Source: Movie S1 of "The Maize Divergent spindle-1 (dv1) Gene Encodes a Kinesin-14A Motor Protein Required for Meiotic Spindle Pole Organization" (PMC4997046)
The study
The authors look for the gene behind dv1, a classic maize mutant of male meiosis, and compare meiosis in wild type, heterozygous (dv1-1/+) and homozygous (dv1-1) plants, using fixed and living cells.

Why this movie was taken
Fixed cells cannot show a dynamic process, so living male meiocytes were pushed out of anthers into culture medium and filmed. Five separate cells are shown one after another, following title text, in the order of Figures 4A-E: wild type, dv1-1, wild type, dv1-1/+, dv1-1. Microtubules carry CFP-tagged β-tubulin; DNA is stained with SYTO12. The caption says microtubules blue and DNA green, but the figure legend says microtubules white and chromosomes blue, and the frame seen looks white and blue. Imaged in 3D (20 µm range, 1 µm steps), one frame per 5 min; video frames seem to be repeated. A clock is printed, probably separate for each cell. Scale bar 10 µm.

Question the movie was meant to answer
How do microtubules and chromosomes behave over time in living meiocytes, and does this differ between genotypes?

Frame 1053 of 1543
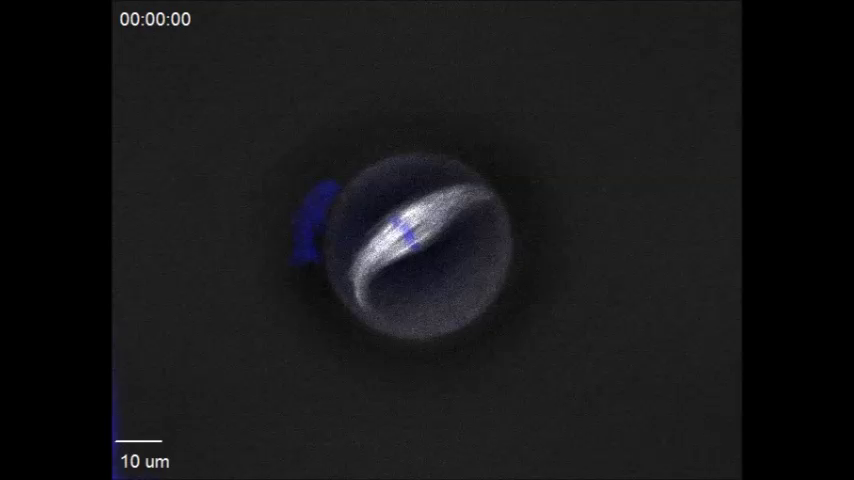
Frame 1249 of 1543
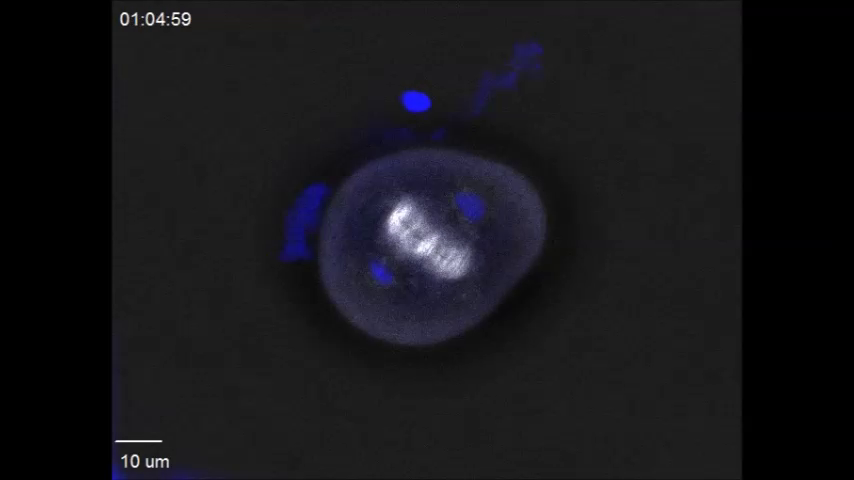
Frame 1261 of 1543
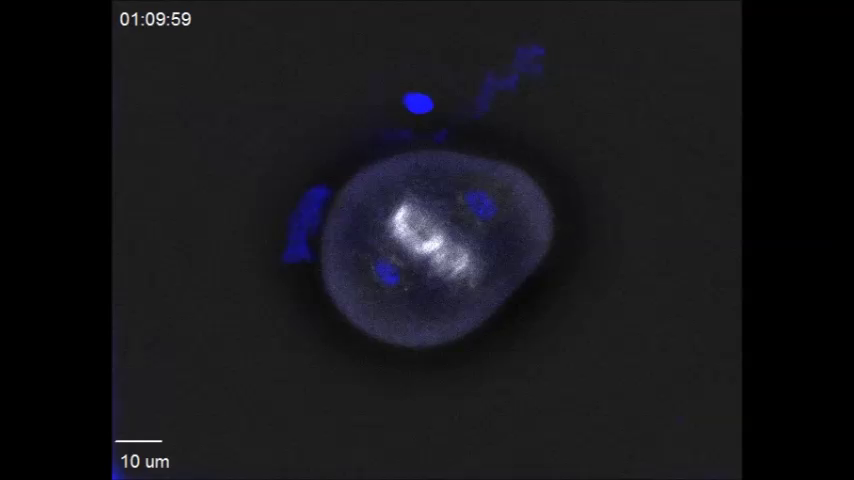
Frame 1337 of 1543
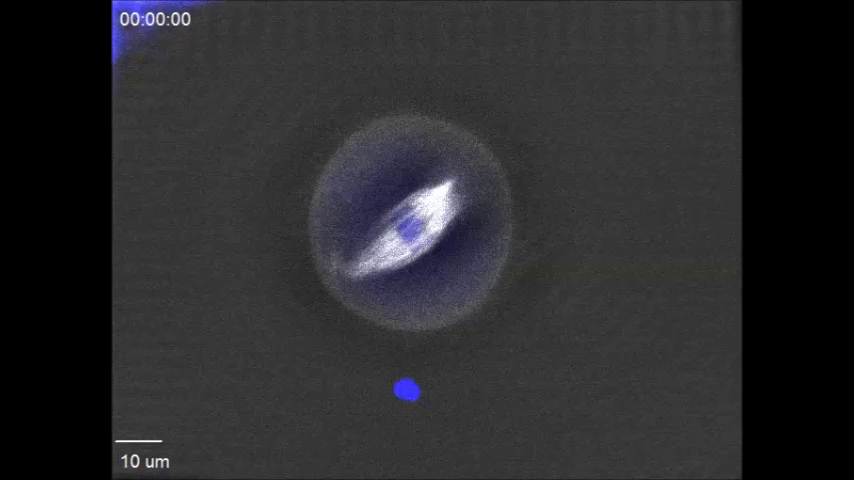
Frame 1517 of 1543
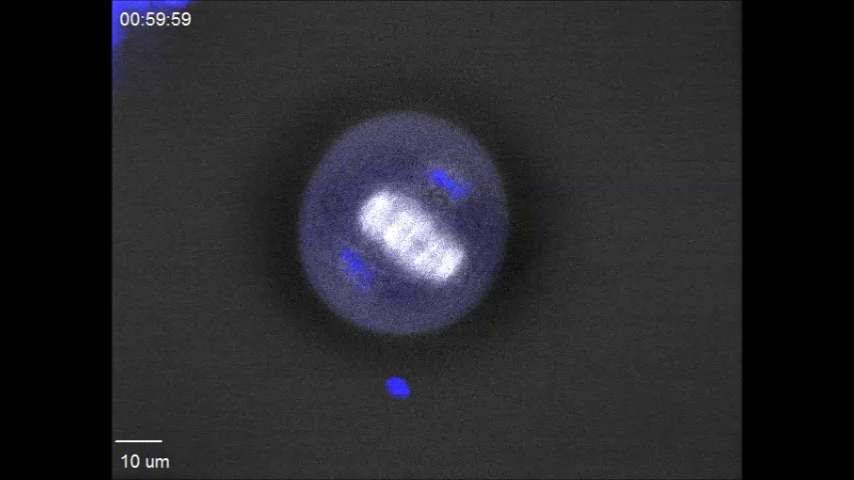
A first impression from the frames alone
Separated chromosome sets draw back toward each other in both cells carrying dv1-1, then move apart again. Seen: the sets close from about 19 to 14 µm in dv1-1/+ and from about 24 to 16 µm in dv1-1, while the fibres between them thin to almost nothing. They then move out to 24-26 µm as the phragmoplast widens. In the dividing wild-type cell the sets move apart without a dip at 5-min sampling. Established: anaphase spindles elongate by midzone sliding, and losing the midzone removes the structure that holds the sets apart. Inference: overlong, poorly capped spindles press on the cortex, and the sets recoil elastically when the midzone dissolves; alternatively, new radial microtubules around each set pull the sets together. The later outward move suggests phragmoplast expansion or nucleus-to-midzone microtubules reposition the nuclei. There is one cell per case, and tilt of the axis could shorten the projected distance.

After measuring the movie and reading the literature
Separated chromosomes slide back before plant cells divide
In six clearly measurable maize pollen mother cells carrying the dv1 mutation, the two separated chromosome groups slid back toward each other by about a fifth to a third, and in the longest recordings moved apart again; one of two normal cells, and a mutant-carrying cell that did not separate so far, showed only a small dip.

Three tests this finding needs could not be run: true 3D distances, faster sampling and cutting the midzone. What follows is projected distance at 5-min steps, in 8 dv1-carrying and 2 wild-type cells.

Maize male meiocytes pull their chromosomes apart on a spindle without centrosomes, then build a phragmoplast between the two sets. The first reader saw the sets return toward each other in two cells carrying dv1-1, a kinesin-14A mutation. That is confirmed. In the Fig 4E dv1-1 cell the distance goes 26.2, about 17, then 27.3 um; in the Fig 4D dv1-1/+ cell 19.2, 14.2, 24.8 um; the Fig 4C wild type rises without a dip. Cell diameters are nearly steady, and tilt would need more than 12 um of depth between sets that both look sharp.

Movie S2 repeats it: four further dv1-carrying cells fall by 19-26%. Two weaker heterozygous cells, with changing focus, fall by 8% and 16%. So 6 of 8 dv1-carrying cells retreat by at least 19%. One of two wild-type cells dips by 10%. Re-separation of more than 5 um is seen in 3 of 8 cells; three clips end too soon to tell.

The evidence narrows the interpretation. All six strong retreats belong to cells whose sets passed 17.9 um; cells that stopped at 16.8 um or less fell by 0-16%, including a heterozygote that behaves like wild type. Travel distance, not genotype alone, predicts the retreat. Midzone loss is not required, because the S2 dv1-1 cell retreats with a bright central bundle. I first thought all cells returned to one distance near 15 um. That rests on the Fig 4E cell: without it the minima track the peaks (r=0.98, n=5), closer to a constant returned fraction. Elastic relaxation and active inward pulling both remain open.

The source paper reports the outward half: longer half-spindles (Fig 2C) and longer anaphase travel (Fig 4G). Fig 4D stops before the retreat and Fig 4E just as it starts; the text never mentions it. The nearest opened paper, PMC9031645, describes a fast collapse of tubulin spindle length in wild-type maize at the same stage. The retreat may be its enlarged chromosomal side. What is left as new is that the chromosome sets themselves come back. A related maize anaphase paper could not be opened, so priority is not settled.

The next step is to re-measure the existing z-stacks in 3D through telophase in all genotypes, and compare retreat with peak distance and with first appearance of the disc.

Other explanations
1. Passive elastic recoil after midzone loss. For: fibres nearly vanish in 4E and S2 het-2, with poles bent along the cortex; a near-constant returned fraction in 5 of 6 cells is what a spring would give. Against: the S2 dv1-1 cell retreats 19% with a bright midzone; 4E takes at least 10 min at about 0.8 um/min, slow for simple elastic release. No ablation possible here. 30%.
2. Active pulling inward by asters and new central bundles. For: retreat coincides with asters and first bundles in 4D, 4E, het-4, het-5. Against: no polarity or drug data. 30%; a mixture of 1 and 2 is likely.
3. Normal spindle collapse, larger only because the sets went farther. For: small dips in one wild-type cell and het-1; fast tubulin collapse published in wild type. 50% that no mutant-specific mechanism is needed; compatible with 1 and 2.
4. Tilt or slice choice. Against: same phase in all 6 clear cells, both sets in focus in 5 of them checked. For: het-1 and het-3 do change or lose focus, so their falls may be partly this. 7% as main cause of the six.
5. Culture stress or photodamage. For: cells rarely finish anaphase in culture. Against: the mutant cells filmed long enough complete a phragmoplast, and wild type filmed the same way retreats 0-10%. 10%.

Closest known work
PMC9031645 (maize live meiosis, wild type; passages opened) is the nearest opened paper. Same: imaging method and stage; spindle length falls at 0.45 um/min, then collapses at 4.3 um/min once chromosomes have reached the poles. Differs: it measures the tubulin object, not set distance; no dv1; no chromosome retreat in the passages read. Left as new: chromosome sets themselves come back 19-36% in 6 cells and re-separate in the long clips.
PMC4997046 (source; opened): same cells, outward half only.
Nannas et al. 2016, J Cell Sci, on maize anaphase asymmetry: searched, not obtainable, so priority is unsettled.
PMC6559805 (Arabidopsis live meiosis; passages opened): no retreat in the passages read.
PMC9018073 (fission yeast; passages opened): anaphase spindle collapse when overlap is lost without ase1.
PMC1847834, PMC8218814 (crane-fly; abstracts only): drug-treated anaphase chromosomes move backward from the poles.

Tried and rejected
Fixed end distance (my first reading): peak-against-drop r=0.87 in six mutant cells but -0.58 without Fig 4E; equal-variance test p=0.10 and 0.23. Narrowed.
Genotype as sufficient cause: het-1 falls only 8%.
Midzone loss as necessary: bright midzone in S2 dv1-1.
Zoom or cell shrinkage: diameters nearly steady.
First automatic tracker was caught by debris in 4D and missed weak sets in het-1 and het-3; regions redefined and the two cells re-measured from seeds. WT S2a after frame 289 not used because the right set fades.
Not runnable: 3D distances, faster sampling, ablation, sibling wild-type statistics.

